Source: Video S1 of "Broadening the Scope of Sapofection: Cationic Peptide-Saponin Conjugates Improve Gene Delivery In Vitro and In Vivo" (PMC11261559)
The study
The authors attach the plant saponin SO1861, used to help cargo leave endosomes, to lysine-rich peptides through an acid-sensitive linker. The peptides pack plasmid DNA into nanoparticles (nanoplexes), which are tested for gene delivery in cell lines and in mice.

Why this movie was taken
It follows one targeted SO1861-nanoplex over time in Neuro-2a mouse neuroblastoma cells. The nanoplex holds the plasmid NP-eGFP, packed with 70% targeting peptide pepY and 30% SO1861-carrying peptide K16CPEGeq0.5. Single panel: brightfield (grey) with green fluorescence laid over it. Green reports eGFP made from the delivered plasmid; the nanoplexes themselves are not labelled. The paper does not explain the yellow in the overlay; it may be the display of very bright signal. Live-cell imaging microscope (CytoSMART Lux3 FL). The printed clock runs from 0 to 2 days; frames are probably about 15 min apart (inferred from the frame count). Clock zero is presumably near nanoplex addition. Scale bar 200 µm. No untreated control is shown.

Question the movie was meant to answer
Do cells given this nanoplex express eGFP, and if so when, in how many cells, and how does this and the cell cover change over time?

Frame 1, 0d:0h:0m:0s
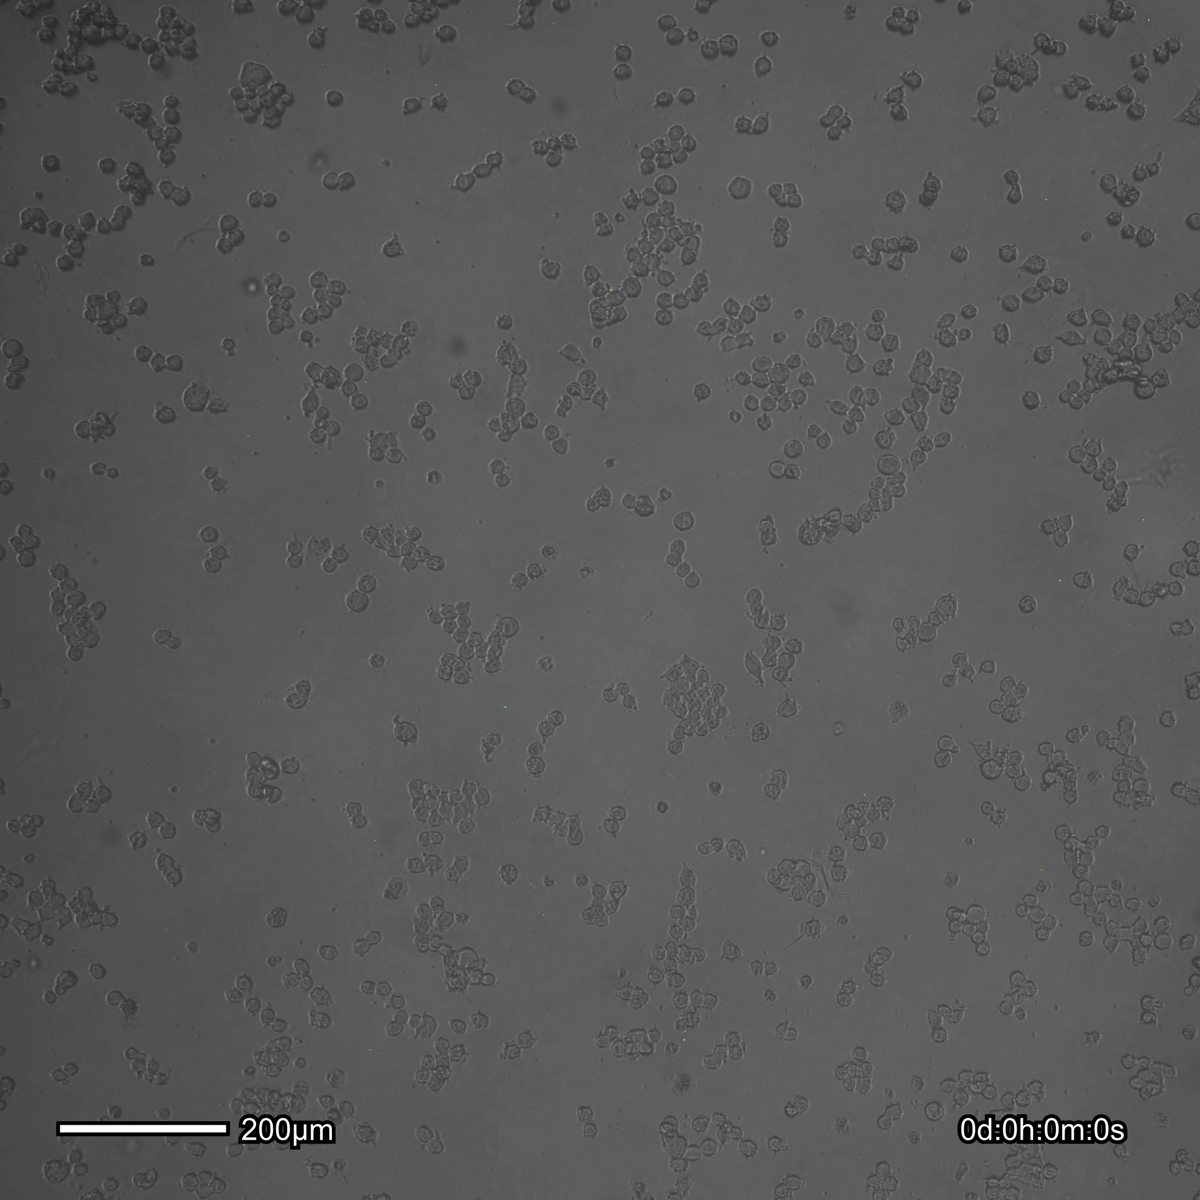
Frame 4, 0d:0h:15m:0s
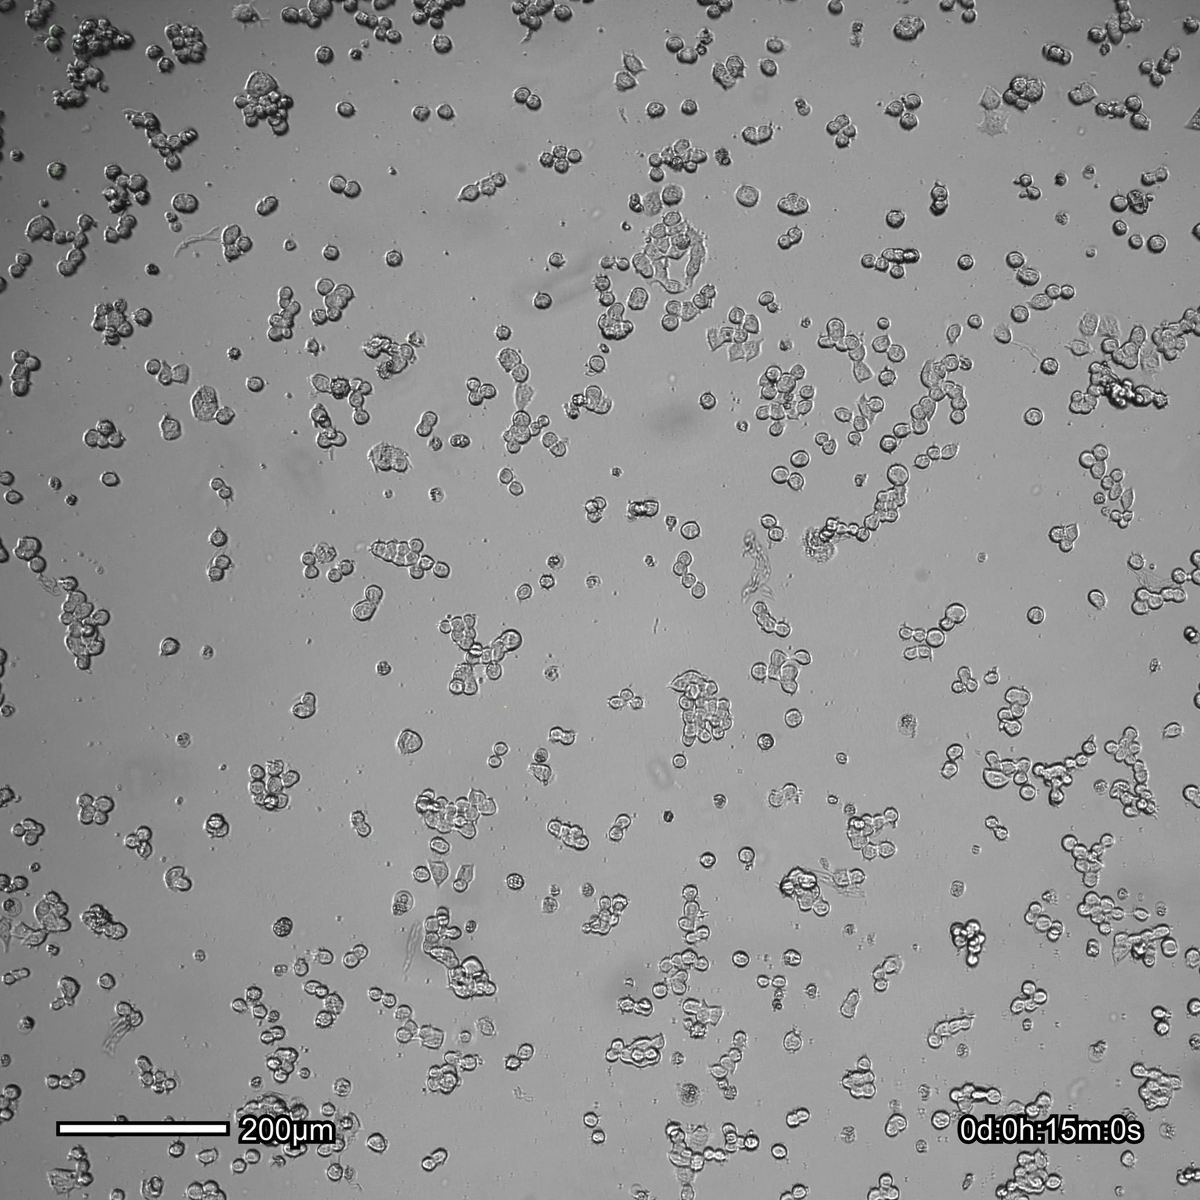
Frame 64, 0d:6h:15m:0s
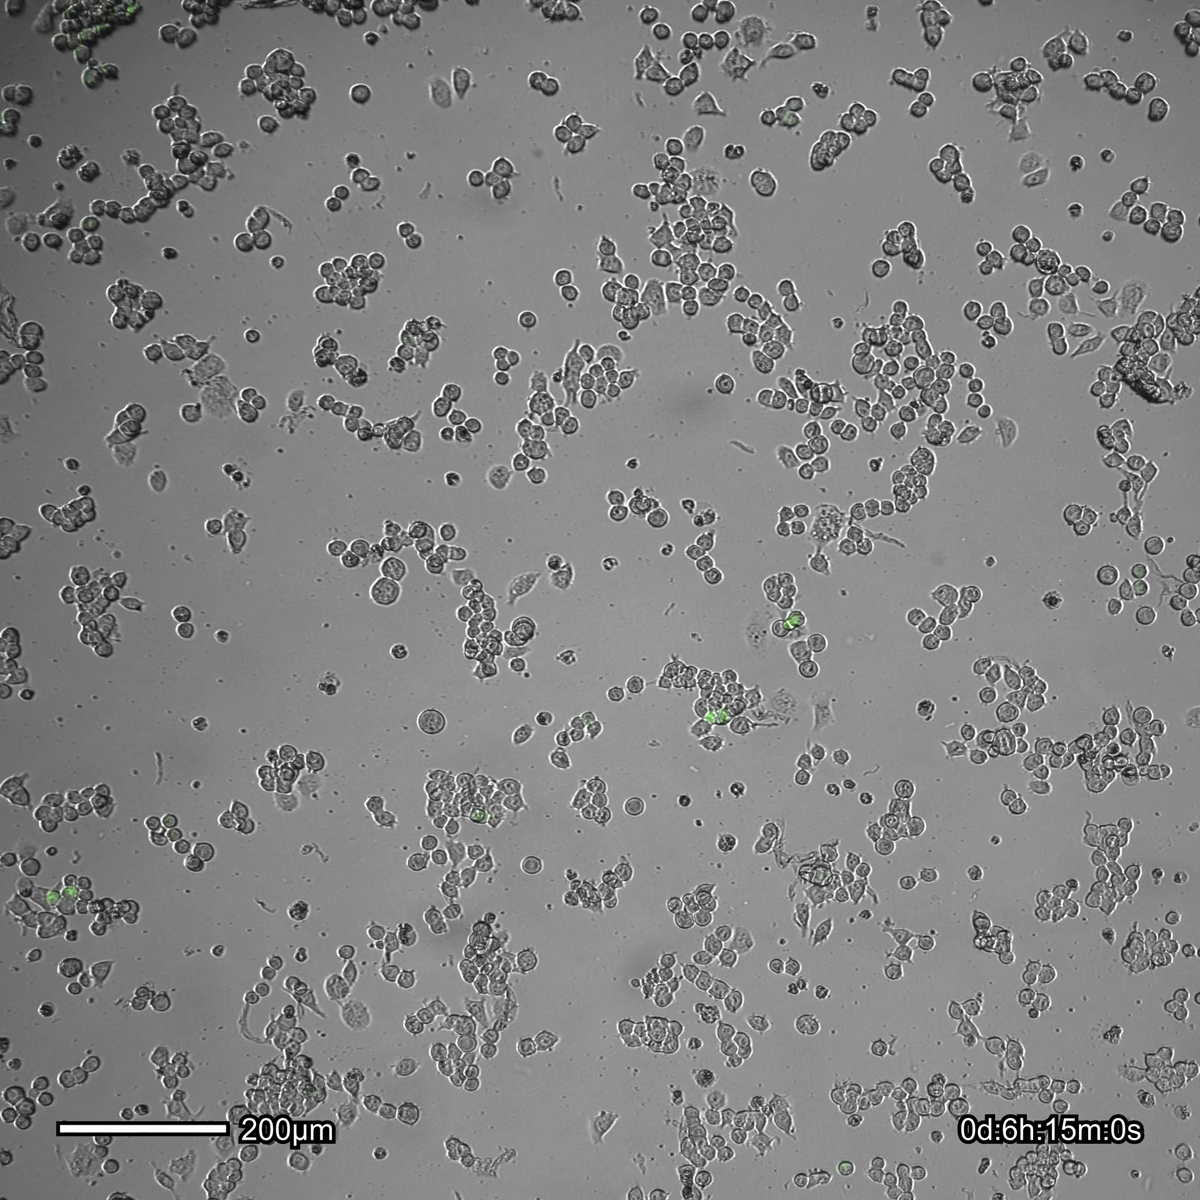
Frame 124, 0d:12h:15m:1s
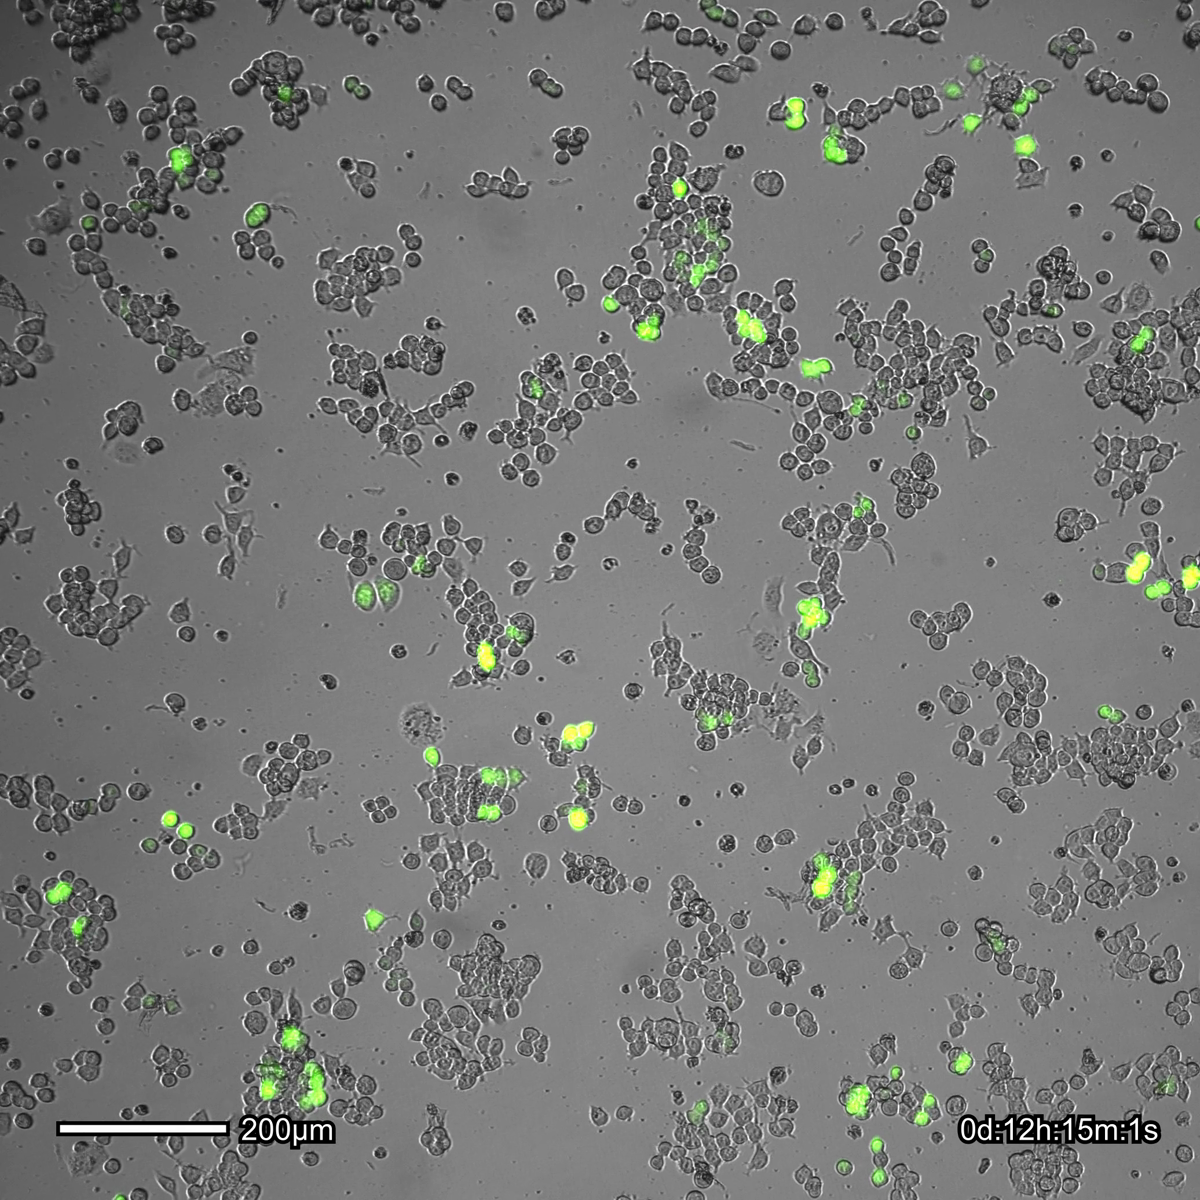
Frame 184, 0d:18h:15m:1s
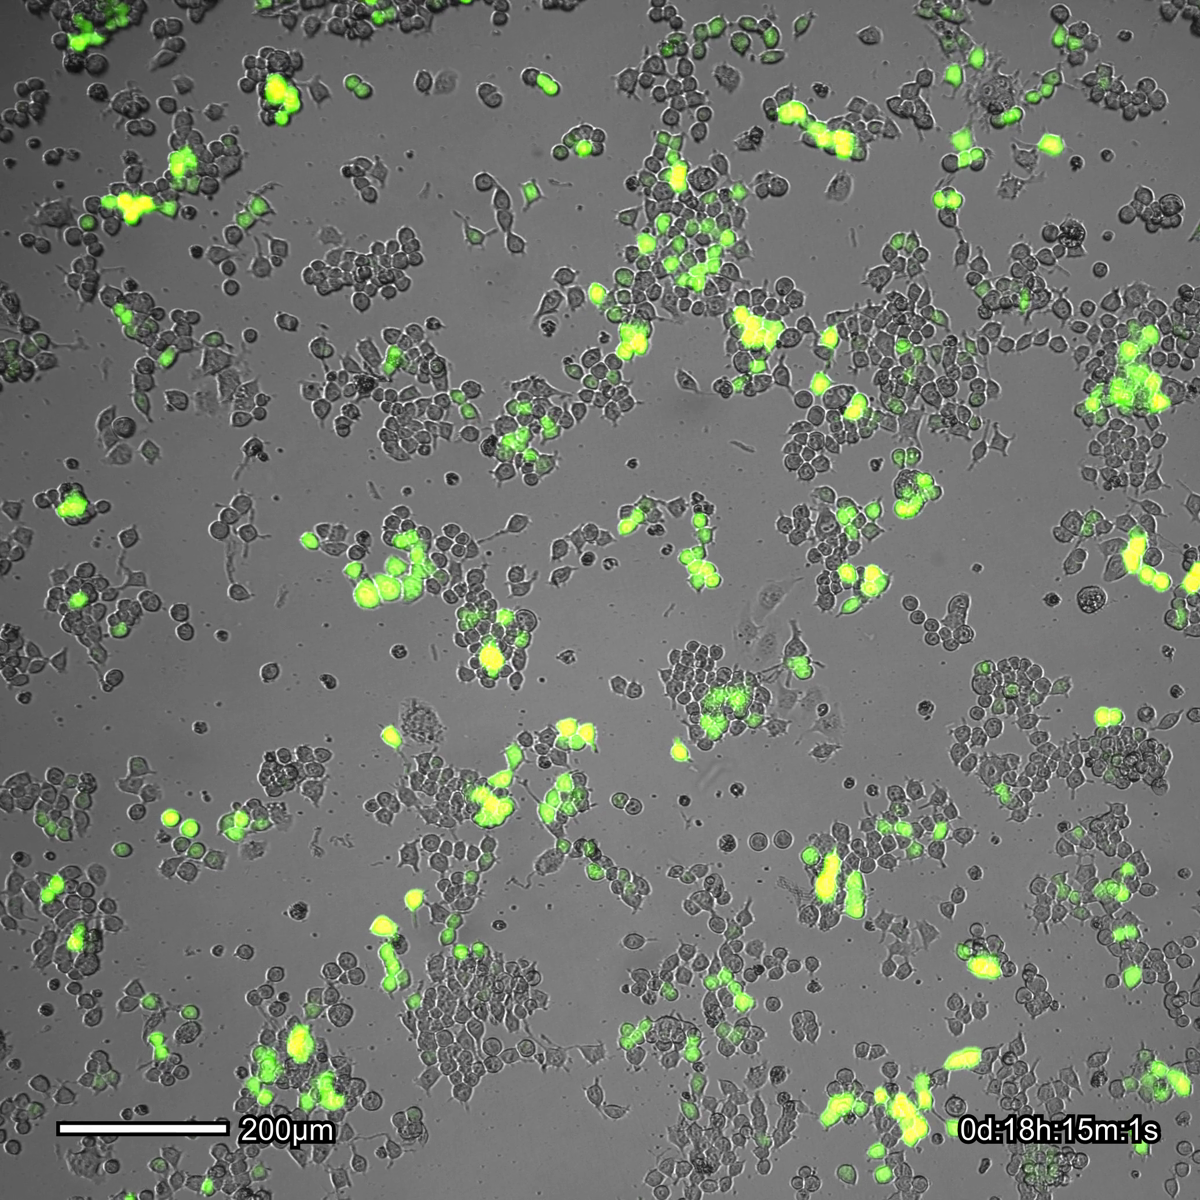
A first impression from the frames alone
Early expression appears in matched daughter pairs soon after division. Seen, from the notes: at least four pairs trace to cells that divided at about 4.5-5.25 h and lit up alike 1-1.5 h later. Established: in HeLa and U2OS cells plasmid enters as the nuclear envelope re-forms. Inference: equal brightness suggests similar plasmid numbers in both daughters, which implies many copies in the mother's cytoplasm, or one cytoplasmic pool split evenly. The interval is short for transcription, translation and folding, so some plasmid or transcript may already have been available before division.

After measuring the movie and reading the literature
Early green cells are often newborn sister pairs
In this one movie, 8 of the first 13 sites that made the delivered green protein were cells that had divided one to two hours earlier, a timing already known for other gene-delivery reagents.

Two limits first. Nothing in the movie labels plasmid or nuclear envelope, and no cells are arrested, so nuclear entry at division cannot be tested here. And my blind test on later-lighting cells did not reach significance.

Do the first green cells come in newborn pairs? Often, yes. I followed early sites backwards. In the clearest (D, E, F, H) a mother splits at 4.75-5.25 h, both daughters stay dark for about an hour or more, then turn green together at 6.25 h, as the first reader said. Of 13 sites green by 7.5 h, 8 trace to a division 1.0-2.0 h earlier, 3 lie in unresolvable clumps and 2 are dim singles with no recent division seen. At most 1 of about 22 dark cells divided in a comparable window (p=0.0004). I knew which were which.

For later sites the case weakens. To 12.5 h, 9 of 23 divided first, 12 were unresolved and 2 were not seen to divide. I then mixed new sites (onset 12.5-17 h) with dark ones, hid the colour and scored before unblinding: division in 5 of 11 lit and 1 of 8 living dark sites, p=0.18. In one of the five the lit cell is not clearly a daughter, and several late sites light as single cells. The claim is therefore kept to the early sites.

Sisters usually match: median dim-to-bright ratio 0.89 against 0.60 for shuffled cells, but three of ten pairs differ about twofold. Part of the match is expected, since sisters light at the same time. It does not give plasmid numbers. Division is not sufficient: some dividing neighbours (E-left, J-lower) were still dark when their strips ended. It may not be necessary: cell T lit slowly with no division seen from 2.5 h.

The reader's last step, that plasmid or transcript must be active before division because the lag is short, is not needed: in CHO cells eGFP was first seen 70 min after division, in both daughters. HeLa and U2OS cells behave alike with a 150 min median.

The source paper gives only onset from 5.5 h and whole-field coverage; Figure 4 and SI pages S10-S13 add nothing on division. The finding is real for the early pairs and unreported there, but it is one more example of a known rule. What is new is only the setting, Neuro-2a with a saponin-peptide nanoplex.

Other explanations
1. Plasmid or transcript active before division (the reader's last inference). For: nothing specific. Against: the lag is not too short, as eGFP appeared 70 min after division in CHO cells; none of the 8 traced mothers was seen green. About 5%.
2. Mitosis helps by dispersing DNA from endosomes or particles as well as by opening the envelope. For: seen in CHO/HEK with labelled DNA. Not testable here. About 25% as a contributor, overlapping the main explanation.
3. Chance or choice of clear cases in fast-dividing cells. For: scoring of 8/13 was unblinded, clear isolated sites are easier to trace, blind test p=0.18. Against: early contrast 8/13 to 1/22. About 10%.
4. A common switch-on near 5.5-6.5 h, seen first in newborn cells. Against: 8 later sites also divided 1.5-2.75 h before green. It may explain why nothing lights before 5 h. About 10%.
5. Round cells only look brighter. Against: green rises to near saturation and appears in the flat pair e. About 2%.
6. Spill-over between unrelated neighbours. Against: one mother splits into two lit cells in D, F, H. About 2%.

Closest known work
PMC11969153 (2025; opened, passages read), nearest: CHO/HEK with lipofectamine or PEI; eGFP first seen 70 min after division, consistently in both daughters. Same: order, lag, pairing. Differs: cell line, carrier, labelled plasmid.
PMC8776997 (Haraguchi 2022; opened, passages read): HeLa/U2OS, RFP only after mitosis, 2-5 h after segregation (median 150 min, n=594), comparable daughters, late expressers often in one daughter only (compare the late singles here).
PMC5705778 (review; search result only).
Left as new: only the case, Neuro-2a with a peptide-SO1861 nanoplex and a 2487 bp Nanoplasmid.

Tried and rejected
Blind test on new late sites: not significant. Counting fates of all dividing cells in random fields: too few cells, the one clear pair left the crop, so the share of divisions that lead to green is unknown. Tracing A, C, Q and V at higher zoom: unresolved. Pair g first looked undivided; a division at 7.0 h was found. Bright singles Y and c: no sister found, unresolved. First sister-ratio test used selected pairs only; redone with unequal A and G.

